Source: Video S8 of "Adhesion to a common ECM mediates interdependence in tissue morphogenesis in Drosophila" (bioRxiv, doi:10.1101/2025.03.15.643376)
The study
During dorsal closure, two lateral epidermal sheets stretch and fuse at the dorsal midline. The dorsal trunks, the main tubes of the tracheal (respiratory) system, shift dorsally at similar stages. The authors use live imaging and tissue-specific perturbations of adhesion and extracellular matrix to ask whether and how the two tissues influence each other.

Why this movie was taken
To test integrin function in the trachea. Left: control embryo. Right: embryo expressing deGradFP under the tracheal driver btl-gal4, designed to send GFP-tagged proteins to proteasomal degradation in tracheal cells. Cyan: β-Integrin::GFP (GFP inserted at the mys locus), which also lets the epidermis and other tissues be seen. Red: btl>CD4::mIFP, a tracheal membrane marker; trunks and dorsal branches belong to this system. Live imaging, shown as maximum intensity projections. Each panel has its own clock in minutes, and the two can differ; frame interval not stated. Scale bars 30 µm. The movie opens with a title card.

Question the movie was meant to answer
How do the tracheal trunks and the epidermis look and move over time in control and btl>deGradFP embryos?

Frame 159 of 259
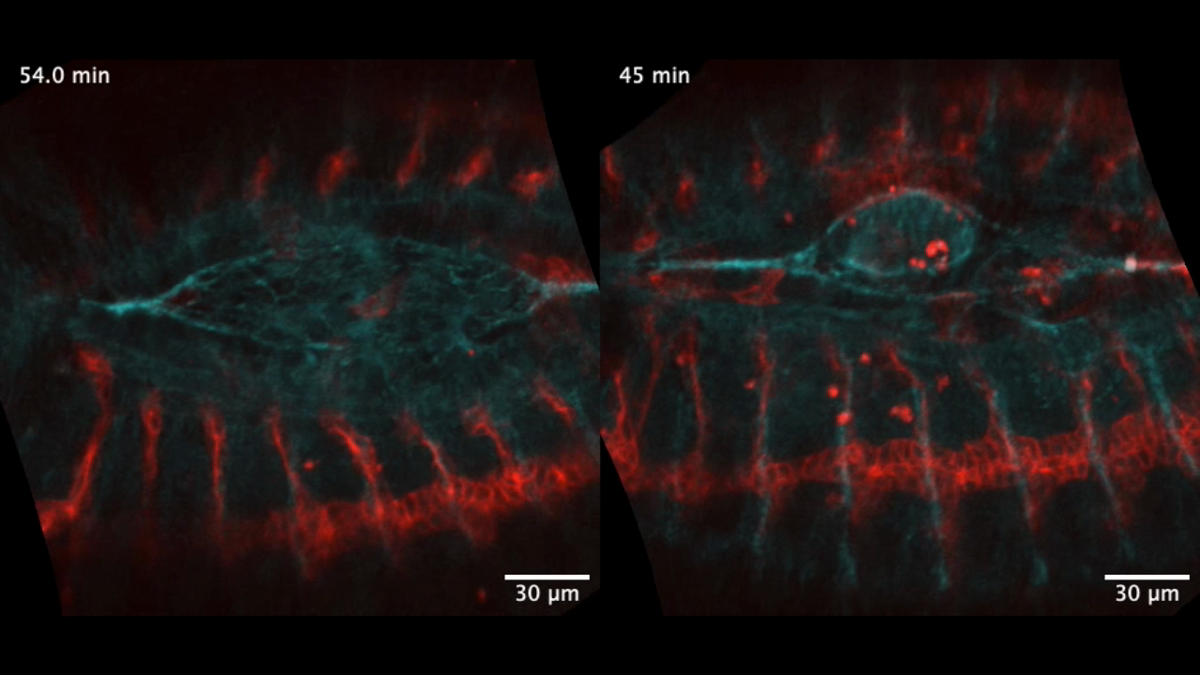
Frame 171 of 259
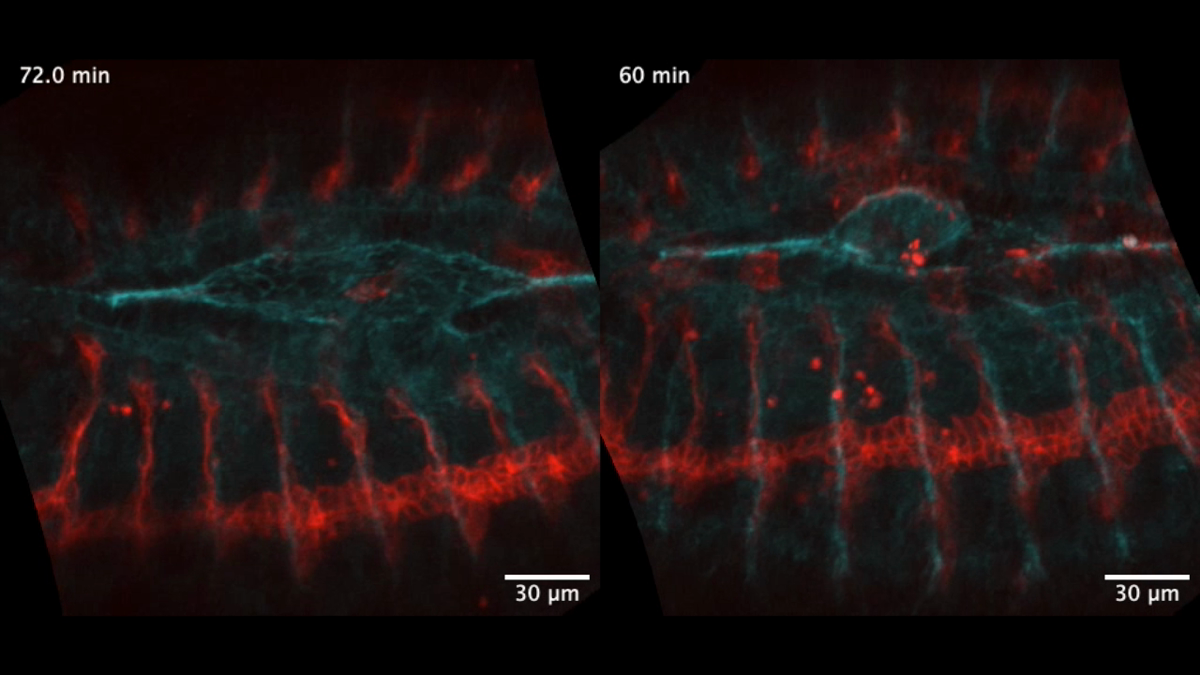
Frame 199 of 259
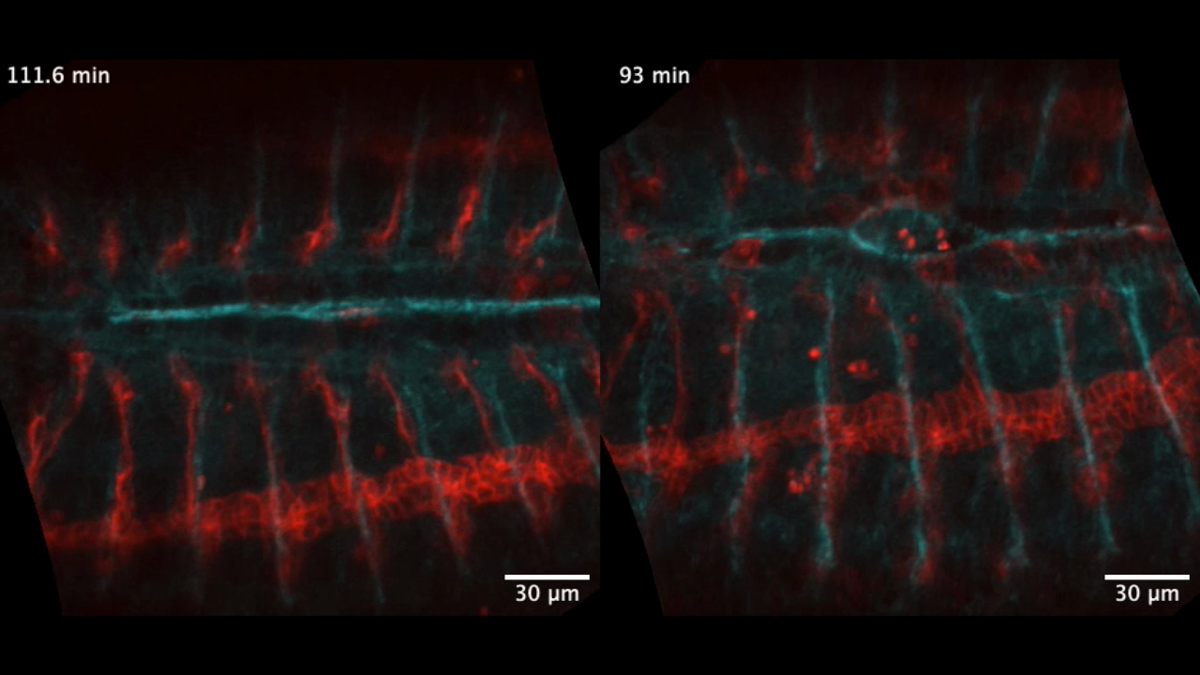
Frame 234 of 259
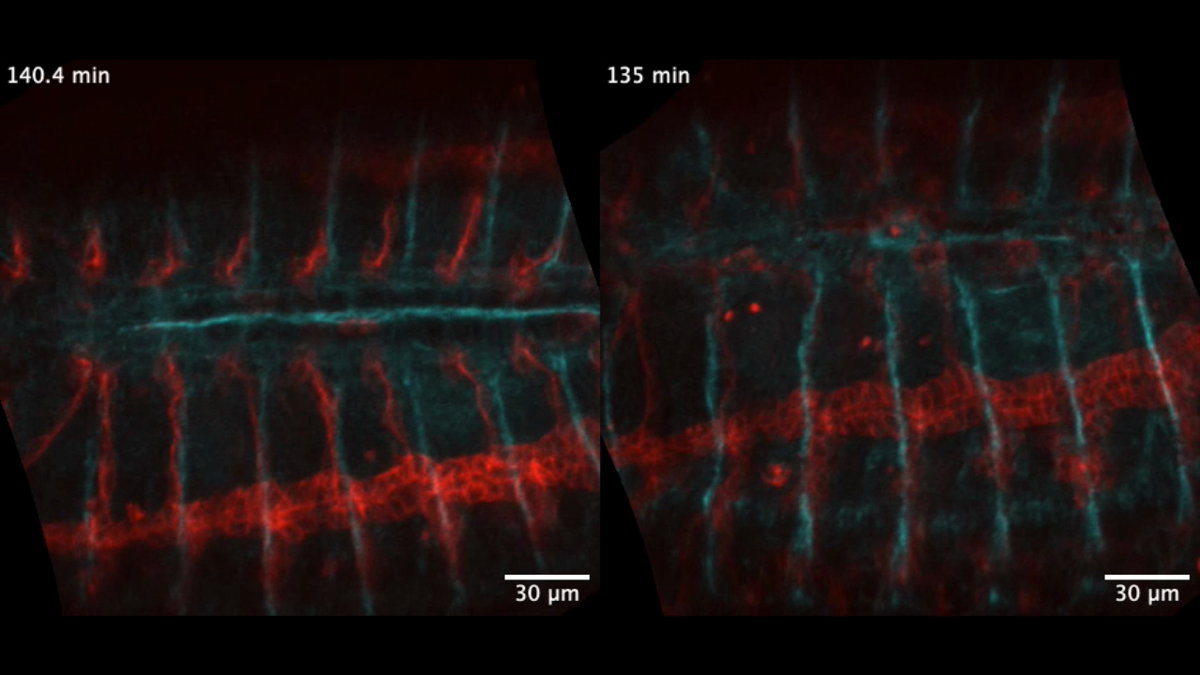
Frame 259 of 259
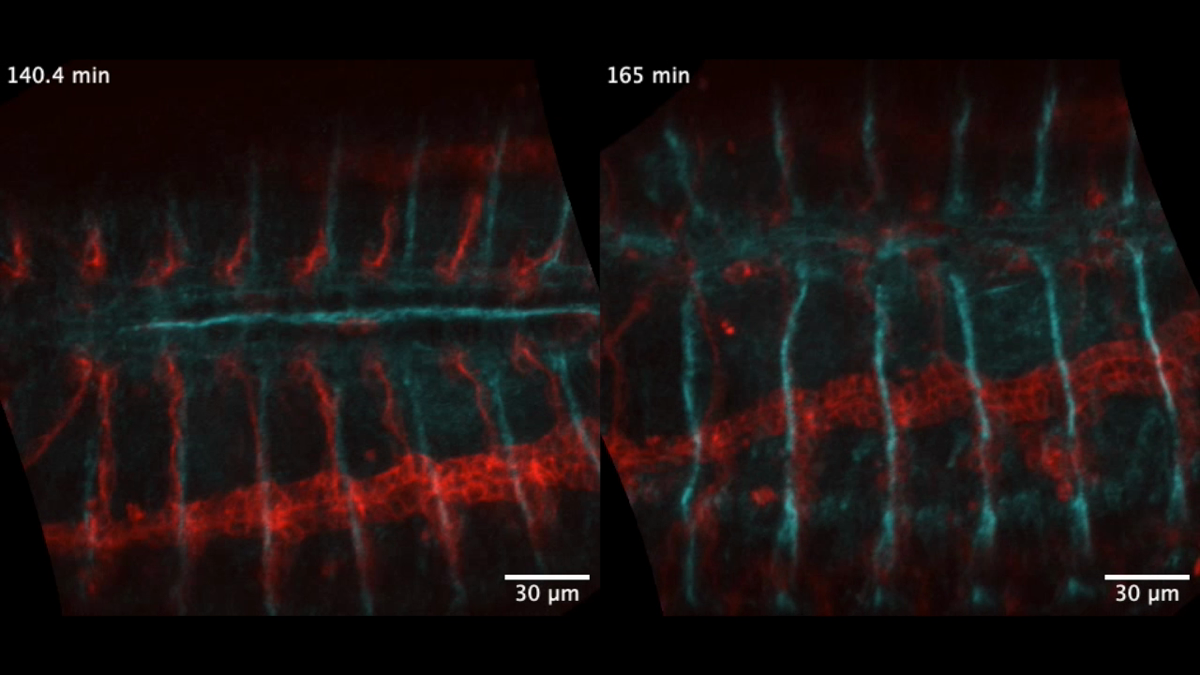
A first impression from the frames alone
Closure appears late relative to muscle-attachment maturation in the deGradFP embryo. Seen: the deGradFP embryo has several long integrin stripes by 42-93 min, while its dome is still open. When the control seals at about 112 min, clear stripes are confined mostly to one end. The deGradFP embryo finishes closing at 120-165 min with bright, complete stripes. Inference: the stripes could serve as an internal developmental clock, suggesting that closure lags other development instead of the whole embryo simply being younger or slower. This partly addresses the staging uncertainty in the notes. Viewing angle and expression level could also make stripes look stronger.

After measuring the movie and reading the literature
Back closure stalls late while muscle attachments mature
In the one filmed fly embryo with integrin targeted in its airways, the hole in the back shrinks ahead of the one filmed control between about 30 and 100 minutes and then stalls at a small bulge while muscle-attachment stripes keep strengthening, but stripe brightness cannot prove that closure is late for the embryo's age.

Several embryos staged by an independent marker would be needed to show that closure is late for developmental age. That test cannot be run: the movie holds one deGradFP embryo and one control.

During dorsal closure the epidermis seals over the back while muscles attach to tendon cells beneath it. The first reader saw strong integrin-rich attachment stripes in the deGradFP embryo while its back was still open, and proposed that closure lags the embryo's own development.

The stripes are stronger. Along five segments per embryo, contrast runs from 0.54 to 2.30 in deGradFP and from 0.41 to 1.30 in control, against a null near zero. One part is wrong: when the control seals, 5 of 5 tracked stripes are present along nearly their full length, only fainter. Long stripes beside an open hole are also normal, as in the control of Video S2 and the paper's stage 14 images.

What matters is when closure falls behind. Between about 30 and 100 minutes the deGradFP opening is shorter than the control's; before that there is no lead. Then it stalls: from 45 um to sealed takes the control about 10 minutes and this embryo about an hour (lengths read once by hand). The last hole surrounds one bulge, while the sealed seam in front of it loses its integrin signal. The control seam fades too, but later and less.

Is closure late for the embryo's age? Undecided by stripes: their curves coincide if the deGradFP embryo is about 54 minutes older at time zero, and nearly as well if its stripes are simply 1.6 times stronger. Stripe span at equal clock times is also similar. For lateness: a brighter display cannot fade the seam, and span growth at closure is larger (+18% against +8%). The stripe excess at matched opening length varies 1.2 to 1.9-fold, but not steadily. I infer a late terminal step with about 60% confidence, in 1 of 1 embryo.

The paper reports the delay in 5 deGradFP against 4 control embryos (Fig. 5J); its Fig. 5I shows an early lead and late plateau, without comment in the passages I read. I found no comparison with attachment stage and no definition of time zero. It already argues that anterior elongation continues when closure is delayed.

Cause is untested. The tracheal driver's marker also labels non-branch-like cells around the opening, densely beside the bulge. If they lose integrin, which was not measured, the stall may be local rather than transmitted from the tracheal trunks.

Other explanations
1. Brighter display, shallower flank, roll or expression (about 0.4 as sole cause of stronger stripes). For: 1.6x scaling fits nearly as well as a shift. Against: it explains neither the late stall nor the seam fading.

2. Whole embryo slower (about 0.05). Against: early narrowing and stripes are not slower; trunk rises about 27 um in 60 min against about 8 um in control.

3. Only a staging offset, no delay (about 0.1). Against: a later start should finish earlier on the clock, yet it finishes about 40 min later; the paper's 5 deGradFP against 4 control embryos shows the same sign.

4. Individual variation or damage in this one embryo, such as mounting pressure producing the bulge (about 0.25). Cannot be tested with one embryo.

5. Direct non-tracheal effect at the hole (about 0.4 as cause of the stall; compatible with the best explanation). For: btl>CD4::mIFP-positive, non-branch-like cells lie around the opening, with a dense patch on the bulge margin; red pixels in the dorsal band 18,879 against 4,268 at frame 121, a count that includes branches. By frame 199 the counts are nearly equal (9,989 against 8,753). Against: integrin loss there was not measured, and the control has some such cells.

6. Obstruction by the bulging striated tissue, gut or amnioserosa (about 0.3; compatible). For: the hole persists around it. Its identity is not established.

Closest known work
PMC13260368 (opened, passages) is nearest: the published version of the source. Same: closure delay after btl>deGradFP, and growth continuing while closure lags. What is left as new: the comparison with attachment stage, the late stall at one bulge and the seam fading before closure, in 1 embryo.

PMC10803605 (opened, passages): JNK and integrins in dorsal closure. Same: loss of Mys disrupts closure, while Mys at muscle attachments is unchanged in hep mutants, so the two can dissociate. Differs: detachment and failure, not a terminal stall; not tracheal.

PMC4670008 (opened, passages): oxygen alters relative timing of head involution and gut formation. Same: embryonic events lose their order. Differs: whole-embryo oxygen; closure against muscle attachment is not among the listed events.

PMC6453563, PMC6127725, PMC3140500 (search results only, not opened): background.

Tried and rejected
- First stripe-tracking run mislabelled stripes between key frames (contrast collapsed, null rose); redone in a check.
- Stripe brightness as a stand-alone clock: rejected, shift and scale fit nearly equally.
- Absolute S2-S4 spacing as a clock: not used; segment identity and roll are unmatched between embryos.
- Seam maxima by image quarter were contaminated by other structures; replaced by local seam contrast.
- Searches for tracheal perturbation delaying closure, and for btl-gal4 outside trachea, gave nothing closer.
- 'Ahead for most of the movie' was narrowed to about 30-100 min, because the first 20 min show no lead.

